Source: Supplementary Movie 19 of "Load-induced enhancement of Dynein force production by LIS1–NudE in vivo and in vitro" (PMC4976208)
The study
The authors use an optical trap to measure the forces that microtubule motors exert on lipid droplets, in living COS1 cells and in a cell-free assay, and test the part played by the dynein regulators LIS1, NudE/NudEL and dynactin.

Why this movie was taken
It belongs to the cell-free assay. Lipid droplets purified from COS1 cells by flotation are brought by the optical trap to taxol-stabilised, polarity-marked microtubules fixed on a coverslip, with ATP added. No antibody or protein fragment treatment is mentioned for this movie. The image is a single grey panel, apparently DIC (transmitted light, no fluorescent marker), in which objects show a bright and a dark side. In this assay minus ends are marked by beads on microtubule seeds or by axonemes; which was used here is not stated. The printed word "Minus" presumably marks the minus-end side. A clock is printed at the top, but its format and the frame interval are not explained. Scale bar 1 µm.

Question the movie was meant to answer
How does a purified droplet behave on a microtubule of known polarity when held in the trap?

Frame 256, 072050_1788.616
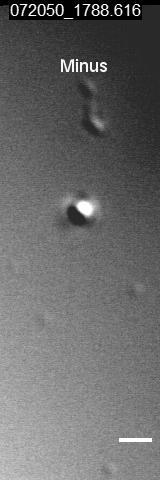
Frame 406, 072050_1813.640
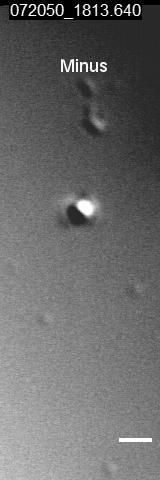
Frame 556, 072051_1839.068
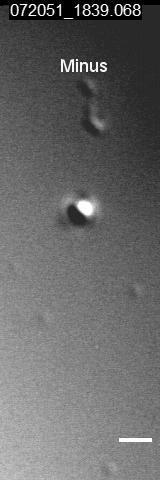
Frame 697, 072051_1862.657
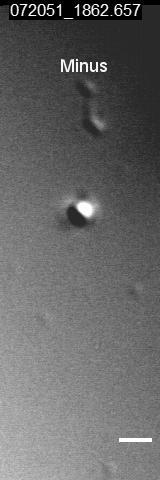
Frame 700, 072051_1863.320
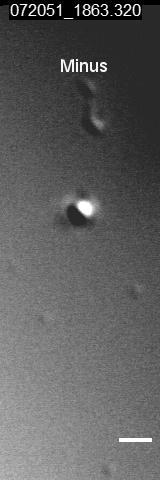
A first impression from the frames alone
The pull creeps upward over tens of seconds within a long stall instead of holding a fixed stall level. Seen (tracked in the notes): the first two pulls stop near 0.13 µm. In the 80 s stall the offset goes from about 0.14 to 0.16, then up to 0.175, and reaches about 0.18 µm before slipping to 0.13 and settling near 0.15. In the 48 s stall it rises to 0.16-0.18, falls after two slips, sits near 0.13, and regains up to 0.18 µm over 15-20 s. A single climb takes only about 1 s, so this drift is 10-20 times slower than stepping to stall. Inference: the force may grow while load is sustained, either because more dyneins are recruited or because load slowly strengthens LIS1/NudE engagement on motors already bound. A slow change of droplet height in the trap, or stage or trap drift, could mimic it. However, the marker stays fixed and released droplets return to within about 0.01-0.02 µm of one resting place.

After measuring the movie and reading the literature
Stalled droplet's pull creeps only sometimes
A fat droplet pulled by molecular motors against a laser trap crept slowly further out beyond drift of its track in 2 of 5 usable stalls, and the paper's own graphs show similar slow rises in both directions and when the suspected regulators are blocked.

What speaks against the finding comes first. Only 2 of 5 usable stalls rise beyond drift of the stage after the first two seconds. In the longest stall, the one the first reader leaned on most, the droplet moved 12 nm between 2-5 s and 15-20 s and the surface markers moved 12 nm too. That stall was then flat for 55 s (-0.03±0.11 nm/s). A shorter stall fell by 13 nm.

What remains is real. In the 47 s stall the droplet rose 32 nm while the stage moved 5 nm; after a slip it sat low for about 20 s, then climbed again at about four times the stage's speed. An 8.7 s stall rose 13 nm with no drift. Template and centroid trackers agree on direction in these cases, and released droplets return to one resting place within about 10 nm. In Movie 20, the only other in-vitro movie with stalls, the droplet crept from 0.12 to 0.33 µm in about 6 s beside a still marker. Movie 18 has no stall.

The stage matters because the trap is stationary: a drifting microtubule can carry an attached droplet up the trap without any motor stepping. It changes load; it does not fake the offset. The first reader's fixed marker is incorrect, since it moved about 40 nm.

The LIS1/NudE reading is not supported. The paper plots ramps of 10-30 s with LIS1 or NudE antibody (Fig 5h,i) and in plus-end motion (Supp Fig 4b). Its own minus-end controls creep (Fig 5a) or sag (Supp Fig 4c). The paper analyses change between attempts; I found no text on creep within a stall. No in-vitro blocked movie exists, so this rests on a few published traces.

My preferred account (inference, about 55%) is microtubule drift plus ordinary wandering of a motor team. I tested the second part with a simplified version of the paper's model. With tuned rates, chance gave rises of at least 12 nm in 27% and at least 33 nm in 6% of 48 long stalls, but the simulated wandering lost its memory within 2 s, whereas the observed autocorrelation at 2 s was 0.25 and 0.47. So the size can be ordinary, while the slowness is unexplained by that model. Motors on the droplet may engage slowly; nothing here shows it.

The nearest known result is the source paper itself; endosome stalls with shoulders (PMC4674899) are of the same kind. Nothing clearly new remains beyond a drift-corrected count in one droplet.

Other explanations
1. Stage drift alone. For: equals the 2-20 s rise of the 79 s stall (+12 vs +12 nm). Against: leaves +27 and +13 nm in two other stalls and cannot explain Movie 20. Because the trap stays still, drift changes the load rather than faking the offset. As the whole account about 12%.
2. A slow engagement step of motors already on the droplet, independent of LIS1/NudE (clustering, surface rearrangement). For: slow memory absent from my simple simulation; ramps with LIS1/NudE antibodies and in plus-end motion. Against: only 2 of 5 stalls, one droplet, simplified model. About 17%.
3. Load slowly strengthening LIS1/NudE engagement within a stall. For: both proteins are on the droplets and forces rise modestly between attempts. Against: 10-30 s ramps in antibody traces (Fig 5h,i) and plus-end traces (Supp Fig 4b); no continued rise here. The antibody block may be incomplete, so it is not excluded. About 7%.
4. Recruitment of new dynein from solution: the only additive is ATP. About 2%.
5. Focus or droplet height. For: image match falls slightly on attachment, centroid reads up to about 10-15 nm lower. Against: rises agree within 2 nm in the 79 s and 47 s stalls by NCC and centroid. About 7%; height itself was not measured.

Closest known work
Nearest: PMC4976208 (source, opened): the same slow rises are plotted for the same assay, in both directions and with LIS1 or NudE blocked. It analyses change between attempts. Left as new: only the drift-corrected count within one movie (2 of 5 stalls), not a new phenomenon.
PMC4674899 (passages opened): axonal endosomes on an elastic tether stall gradually with shoulders, attributed to dyneins sharing load stochastically. Same kind of behaviour; different cargo and no 20 s plateaus in what I read.
PMC6335402 (passages opened): CDK5/NudEL follow-up; force and persistence rise per attempt in cells, no within-stall creep in what I read.
PMC13507173 (passages opened): phagosome stall forces by magnetic tweezers; its creep is cell-cortex viscoelasticity.
PMC12407981 (passages opened): kinesin-1 teams under low vertical load; plus-end relevance only.

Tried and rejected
Tests needed and outcome. Tracker agreement: passed. Stable rest position: passed. Fixed marker: failed, it drifts. Rise beyond stage drift: 2 of 5 stalls. Rise throughout a long stall: failed, flat last 55 s in one and negative overall slope in the other. Repeat in another movie: 1 of 1 with a stall. Chance wandering of a motor team: amplitude reachable, slow memory not reproduced, simplified model and tuned rates. LIS1/NudE dependence: no such movie in vitro; judged only from the paper's traces. Force calibration of this droplet and droplet height: cannot be done from the movie.
Duplicate frames: none among the kept frames. Block-bootstrap on short stalls gave zero spread and was dropped. Late-minus-early windows differ in length between short and long stalls, so the counts are rough.

